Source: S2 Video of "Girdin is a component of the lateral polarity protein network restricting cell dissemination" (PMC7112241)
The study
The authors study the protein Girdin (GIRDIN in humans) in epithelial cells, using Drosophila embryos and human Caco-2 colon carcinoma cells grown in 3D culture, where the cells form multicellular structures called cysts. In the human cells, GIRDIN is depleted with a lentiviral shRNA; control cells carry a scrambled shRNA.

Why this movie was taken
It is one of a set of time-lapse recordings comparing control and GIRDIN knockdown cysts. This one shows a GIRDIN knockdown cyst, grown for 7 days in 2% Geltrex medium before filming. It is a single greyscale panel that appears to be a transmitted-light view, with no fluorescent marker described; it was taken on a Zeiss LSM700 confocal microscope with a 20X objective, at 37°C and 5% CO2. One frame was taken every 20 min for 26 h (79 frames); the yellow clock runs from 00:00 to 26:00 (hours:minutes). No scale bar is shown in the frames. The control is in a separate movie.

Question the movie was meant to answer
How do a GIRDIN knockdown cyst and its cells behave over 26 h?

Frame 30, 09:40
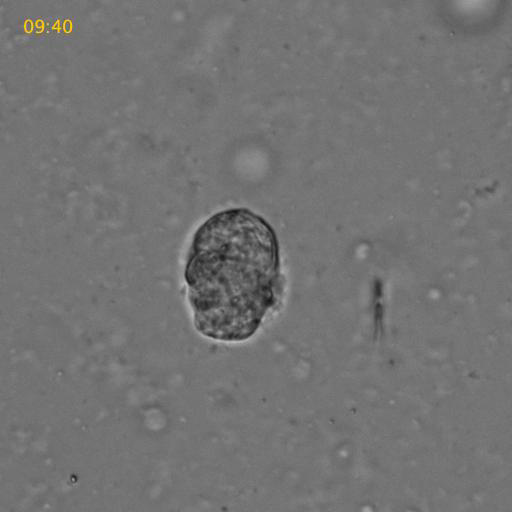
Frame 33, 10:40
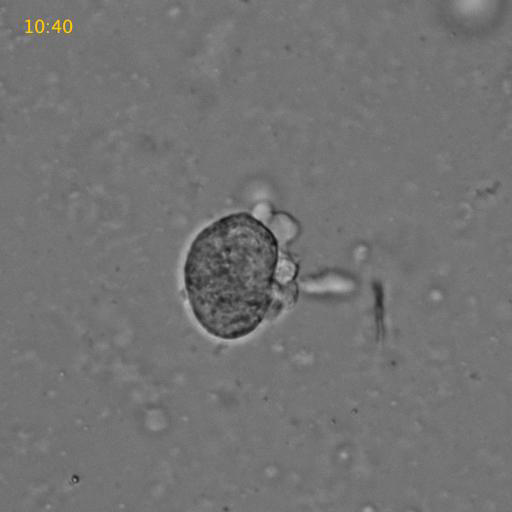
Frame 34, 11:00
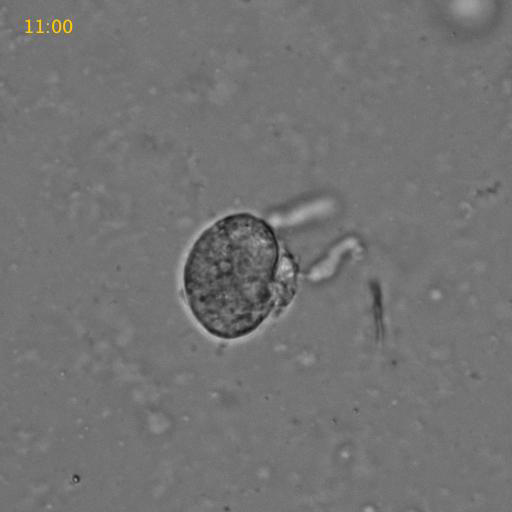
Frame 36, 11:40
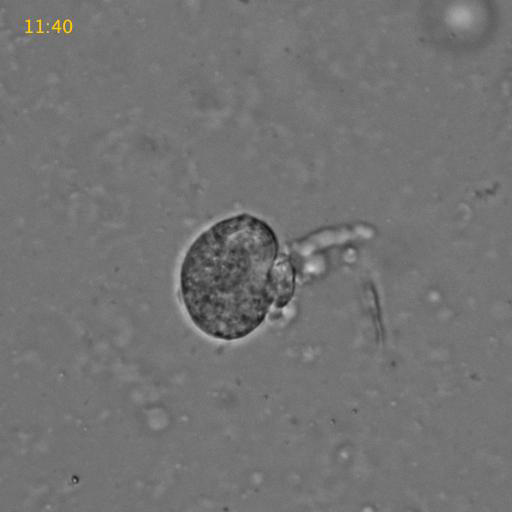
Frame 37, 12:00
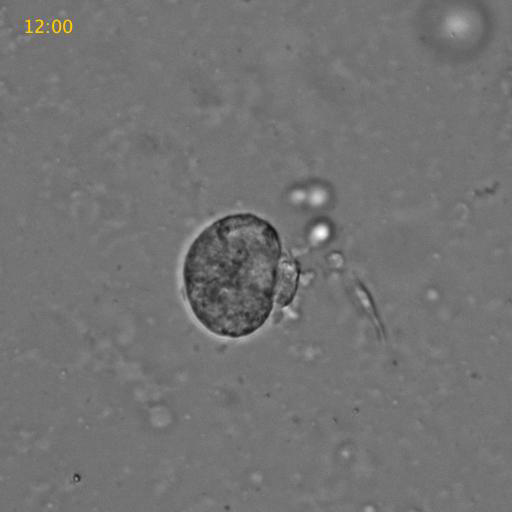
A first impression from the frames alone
The round cyst buckles into joined lobes within one frame interval, then regains a smooth rim but remains oval. Frames: the rim is continuous at 09:20. By 09:40 the body is narrower, longer and cleft. A lower lobe is still pinched at 10:20, and a smooth oval is present by 10:40. Outline area does not clearly fall, and initial roundness never returns. Inference: the speed suggests a mechanical instability, such as a contractile burst, release of a built-up load or yielding of weak contacts, rather than growth. The surface reseals while the shape changes lastingly, so the cell arrangement inside may have reset. Tumbling of an irregular body or a small hidden leak remains possible.

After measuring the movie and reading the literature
Cell ball squeezes suddenly as it sheds cells
In one film of a GIRDIN-depleted colon cancer cell ball, a nearly round body is pinched into lobes between two frames, stays pinched for at least 40 minutes, and is a smooth oval again by the next frame, while cells come off one side.

What could not be tested comes first. The films carry no marker of force, adhesion, matrix or lumen, show one plane every 20 minutes, and include one control. Cause, order of events and dependence on GIRDIN therefore stay open.

The event itself is real, in one of three knockdown cysts. For nine hours the cyst stays nearly round, drifting slowly towards oval. Between 09:20 and 09:40 it narrows by about 10% and lengthens by about 12%, with clefts; by 10:20 a lower lobe is clearly pinched, and projected area is unchanged. The result holds across thresholds, and without segmentation this change and the recoil rank second and third of 78 intervals. Debris and focus are stable. Internal features show in-plane deformation, not rigid rotation, although out-of-plane tilt cannot be excluded.

The squeeze accompanies shedding. Material on the right flank thickens in the first squeezed frame and becomes rounded cells by 10:00-10:20. A weaker elongation at 14:40, the largest single change in the film, is also followed by material at the surface. Yet cells also extend at other times with no squeeze, as in the stills of Fig 5B, so shedding does not require it.

The lasting change is smaller than claimed: the core settles near 1.2, close to the 1.14-1.15 reached before the event. An internal reset is unsupported.

No other film shows squeeze and recoil. Both other knockdown films have their largest change at an abrupt release: fragmentation in S4 and lobe separation in S3. The control keeps its outline, but its wall folds inward and resolves, and its largest change is, relative to its own median, similar to S3. The difference from control is thus one of outline only, in one cyst.

The paper reports extensions, detachment, budding and fragmentation, and attributes them to lost cohesion; it neither describes nor shows the squeeze, and Fig 5B is another cyst. The nearest paper opened shows lumenless ovarian cancer spheroids recovering incompletely and shedding cells after imposed strain. What is left as new is a squeeze with no imposed strain, sudden and mostly reversible, seen once fully and once weakly.

I favour a mechanical squeeze of a weakly cohesive mass, at about 50%. Herniation through a matrix shell is the strongest rival, since the thick rim ends at the waist. Faster 3D imaging of many control and knockdown cysts with myosin, matrix and lumen markers would decide.

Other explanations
1. Herniation through a breached surface matrix shell (about 25%). For: at frames 31-32 the thick dark rim of the upper part ends at the waist and the lower lobe has a thin rim. Against: the lobe is taken back under a smooth rim by frame 33. Test not possible: no matrix marker.
2. Leak and collapse of hidden fluid (about 10%). For: if the body were a prolate ellipsoid, volume would fall about 10%. Against: depth unseen, projected area flat, no lumen visible, and only about 6% of knockdown cysts have a single prominent lumen as read from Fig 4F. Not testable in 2D.
3. Out-of-plane tilt or tumbling of an irregular body (about 12%). Against: persistent upper landmarks and failed in-plane rotation match. Out-of-plane tilt of the lower part, or different motion outside the focal plane, cannot be excluded from one plane.
4. Drift, focus or splice artefact (under 3%). Against: a check.

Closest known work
Nearest: PMC11949850 (opened, passages read): lumenless ovarian cancer spheroids forced through a channel recover slowly and incompletely and shed cells; E-cadherin knockdown increases disintegration. Same: solid, weakly cohesive cluster that deforms, recovers incompletely, sheds. Left as new: here no channel or imposed flow, abrupt onset after nine quiet hours, in a GIRDIN-depleted Caco-2 cyst.
PMC7112241 (source, opened): same films; reports shedding, budding, fragmentation, not squeeze and recoil.
PMC8070162 (opened, passages read): breast acini exert contractile and protrusive forces, breach their basement membrane, release cells; no whole-body buckling and recoil in passages read.
PMC8358442 (opened, passages read): spontaneous lumen-size fluctuations in ovarian spheroids; lumen-bearing.
PMC4684506 (opened, passages read): basement membrane shell carries load and can fracture; detergent-treated.
PMC11078555 and PMC4791242 (not opened; abstract openings): contractility in spheroid escape and invasion.

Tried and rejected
Came out against or weakened the reading: (a) relative frame-to-frame change does not separate the control (3.1 times median) from S3 (3.0) or clearly from S4 (3.7); (b) shedding or extension without squeeze at S2 frames 39-43 and 58-66; (c) oval trend precedes the event and relaxes after it; (d) S2 rim-change peaks at 60-65 and the area gain after frame 33 reflect attached cells, not body motion; (e) S3 rim-change peaks at 20-24 (up to 0.098) match no comparable visible body change and show that this measure has false positives; (f) prolate-volume fall of about 10% leaves a leak open.
Rejected: drift, focus, duplicate frames; rigid in-plane rotation. S4 outline values are unusable because of debris; replaced by the segmentation-free test.
Literature searches found no matching report; they cover titles and abstracts only.

